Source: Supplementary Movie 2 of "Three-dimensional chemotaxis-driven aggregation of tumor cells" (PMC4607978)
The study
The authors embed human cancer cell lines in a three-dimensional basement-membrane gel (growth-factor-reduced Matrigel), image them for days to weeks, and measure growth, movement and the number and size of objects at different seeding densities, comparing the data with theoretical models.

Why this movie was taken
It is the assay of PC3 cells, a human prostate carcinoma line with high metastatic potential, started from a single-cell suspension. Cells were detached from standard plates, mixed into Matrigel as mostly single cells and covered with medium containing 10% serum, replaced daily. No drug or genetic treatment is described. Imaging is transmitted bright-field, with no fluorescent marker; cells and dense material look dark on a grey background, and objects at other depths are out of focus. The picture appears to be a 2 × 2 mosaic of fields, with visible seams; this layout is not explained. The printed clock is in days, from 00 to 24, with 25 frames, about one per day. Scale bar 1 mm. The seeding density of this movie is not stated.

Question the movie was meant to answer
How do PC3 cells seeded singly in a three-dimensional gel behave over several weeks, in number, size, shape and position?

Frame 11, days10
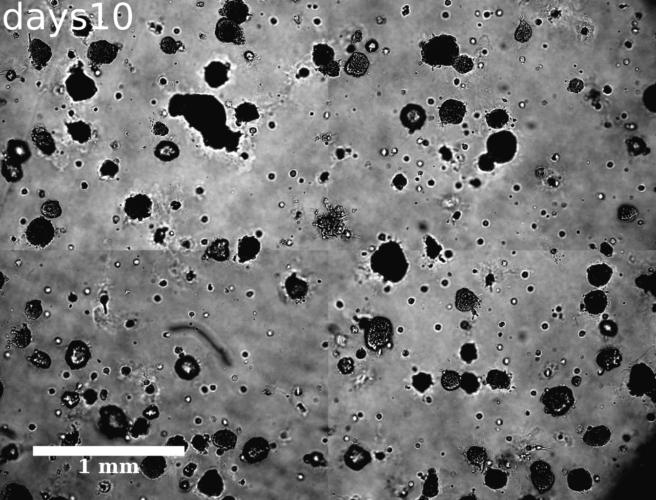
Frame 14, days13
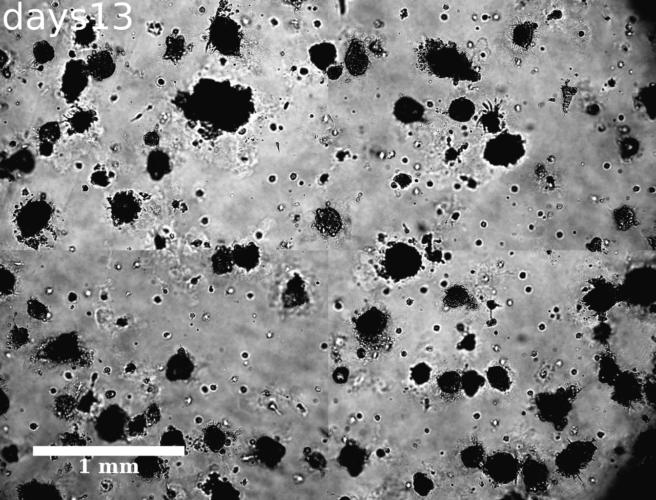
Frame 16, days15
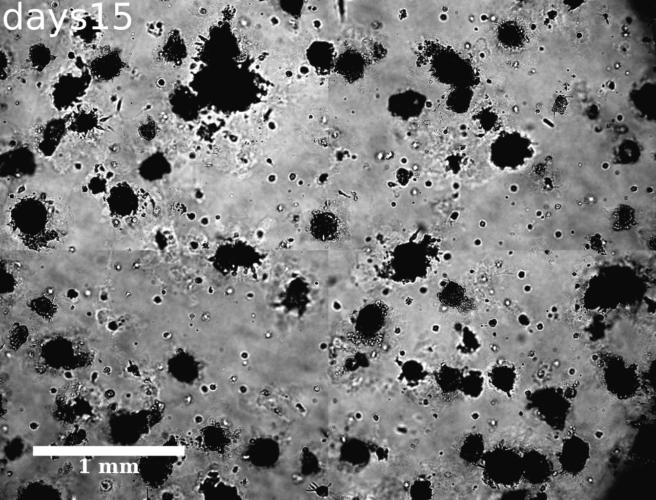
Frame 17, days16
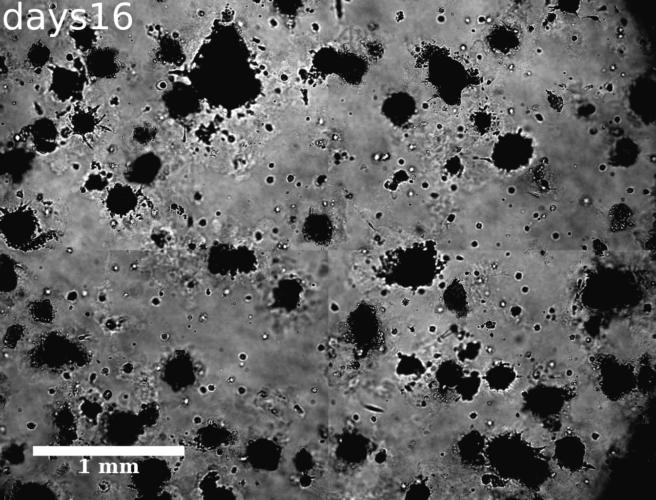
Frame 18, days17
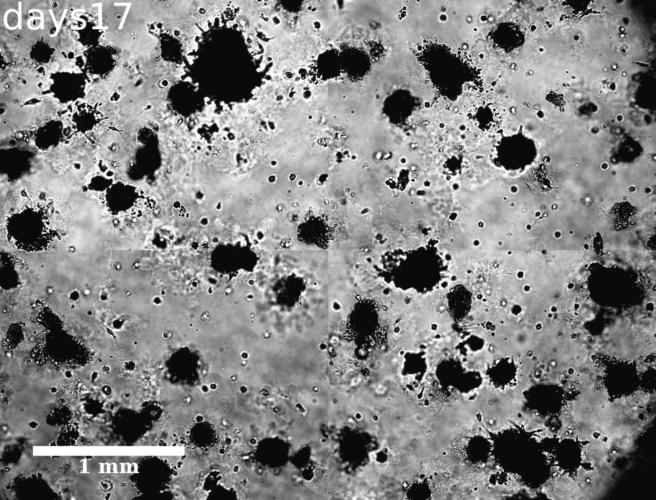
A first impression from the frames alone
A small invasive cluster keeps its place and size for about two weeks while apparently giving off cells. Seen: one cluster of roughly 150 µm can be followed daily from day 9 to day 24 with little net displacement. It becomes spiky by about day 13 and star-shaped by day 16. On day 17 spindle-shaped bodies lie in line with its earlier spikes. Its core does not enlarge and looks paler and more granular at the end, while neighbours grow and fuse around it. Known: an aggregate can hold its size if division is balanced by loss. Inference: this cluster may be a steady source whose division feeds single-cell escape, so its invasive state comes at the cost of clonal growth. Arrest with protrusion, or slow death, would look similar. It also shows that small size does not prevent invasion.

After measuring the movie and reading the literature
Spiky prostate-cancer cluster stops growing while nearby clusters enlarge
One small clump of prostate cancer cells in a gel stopped getting wider after about day 11, grew spikes, appeared to release a few elongated cells and crept toward a neighbouring clump, but too few cells are seen leaving to explain why it did not grow.

PC3 cells in Matrigel first make round colonies, then fuse, and late in culture turn spiky. The first reader picked one small cluster and proposed a steady source: it divides, its daughters leave, so it stays small. No division or death label exists here, so that mechanism cannot be tested directly.

What is seen. The cluster grows from about 48 µm on day 1 to 151 µm on day 11 and stays at 136-157 µm to day 24; a static speck beside it stays in place and sharp, and three thresholds agree. Spikes appear from day 11 and the star is fullest on days 14-18. Spindle cells lie in line with earlier spikes on day 17. Two parts need correction. It moves about 145 µm, one diameter, toward its larger neighbour. And a single clone is not shown, because its outline is lobed on days 6-8. The late paling is small.

Is it special? Of 33 objects of similar size, 14 could be followed without a detected fusion. This one is the most spiky and grows least; 12 of the other 13 enlarge, one other is flat. But across the 14 the link between spikes and growth is not significant (rho -0.49, p 0.07; without this cluster -0.37, p 0.22), and the second most spiky cluster grew from 145 to 212 µm. The largest radial masses are also very spiky.

Does shedding pay for the missing growth? The number of detached bodies nearby does not follow growth (rho -0.13). Matching threefold-growing neighbours would need roughly a thousand lost cells, assuming 18 µm cells. Four to six detached bodies are visible within 160 µm each day, no clear excess over other clusters, and one spindle stays near the core for days. Single-plane daily images may miss exits. The paper's EdU assay shows about 5% or fewer labelled cells by day 13 at 20-40 cells/mm3 and 1-2% by day 18; this movie seems to be the 35 cells/mm3 series of Fig. 1B. A productive source is therefore unlikely, though EdU averages sister wells and cannot explain why this cluster stops while others enlarge.

What is known. PC-3 spheroids switch from round to stellate at days 10-13 in Matrigel, depending on density (PMC2862707). The source paper says single cells detach and cultures suffer by three weeks. The best reading is this known switch in one cluster that has probably stopped dividing; death, hidden depth or exchange with neighbours remain possible. Hourly imaging with nuclear and death markers across many clusters would decide.

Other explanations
1. Steady source, division balanced by escape (first reader), about 0.08. For: some spindles in line with earlier spikes; most spiky and slowest of 14. Against: detached bodies do not track growth (rho -0.13); low late EdU in sister cultures; matching a threefold gain needs about 1,000 lost cells (assumed 18 µm cells), but only 4-6 detached bodies are seen within 160 µm per day, so even complete daily replacement gives tens. Single plane and daily sampling can hide exits.
2. Slow death, about 0.14. For: slightly paler core late, fewer spikes at the end, paper says cells suffered by three weeks. Against: spikes change daily to about day 20; no break-up. Not testable without a marker.
3. Growth in depth, or exchange with the neighbours, about 0.14. For: bridges to the upper neighbour on days 12-16; core saturated. Against: outlines stay separate, core slightly paler.
4. Focus or threshold artefact, about 0.04. Against: static speck sharp, three thresholds agree.
Detached bodies may also come from neighbours: a spindle already lies about 50 px to the right on day 13.

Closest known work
PMC2862707 (Härmä et al. 2010, opened in passages), nearest: PC-3 round spheroids in Matrigel spontaneously become stellate at days 10-13, dependent on density, delayed or partly reverted by fresh medium; single-cell invasion only occasional. Same: cell line, gel, timing, shape. Left as new: only one cluster's daily size against its spikes and visible shed cells.
PMC4607978 (source, opened): reports late single-cell detachment and falling EdU; not the single-cluster balance.
PMC2364090, PMC8616115, PMC4506363: seen as abstract openings only, not opened.

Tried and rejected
Drift/focus artefact as cause of the plateau: rejected. General spike-growth trade-off: not established in 14 clusters. Shed cells as predictor of slow growth: no relation, and no clear excess around the focal cluster. Darkness as thickness: abandoned, core at black level and comparator positions unreliable. Tracks after fusion were not used as growth (the a check panel merges objects; a check stops at detected fusion, leaving 14 of 33, which may bias toward isolated clusters). Comparator (283,292) is out of focus and near a neighbour. Literature searches for a single-spheroid growth-invasion trade-off gave no direct match, a limited search.

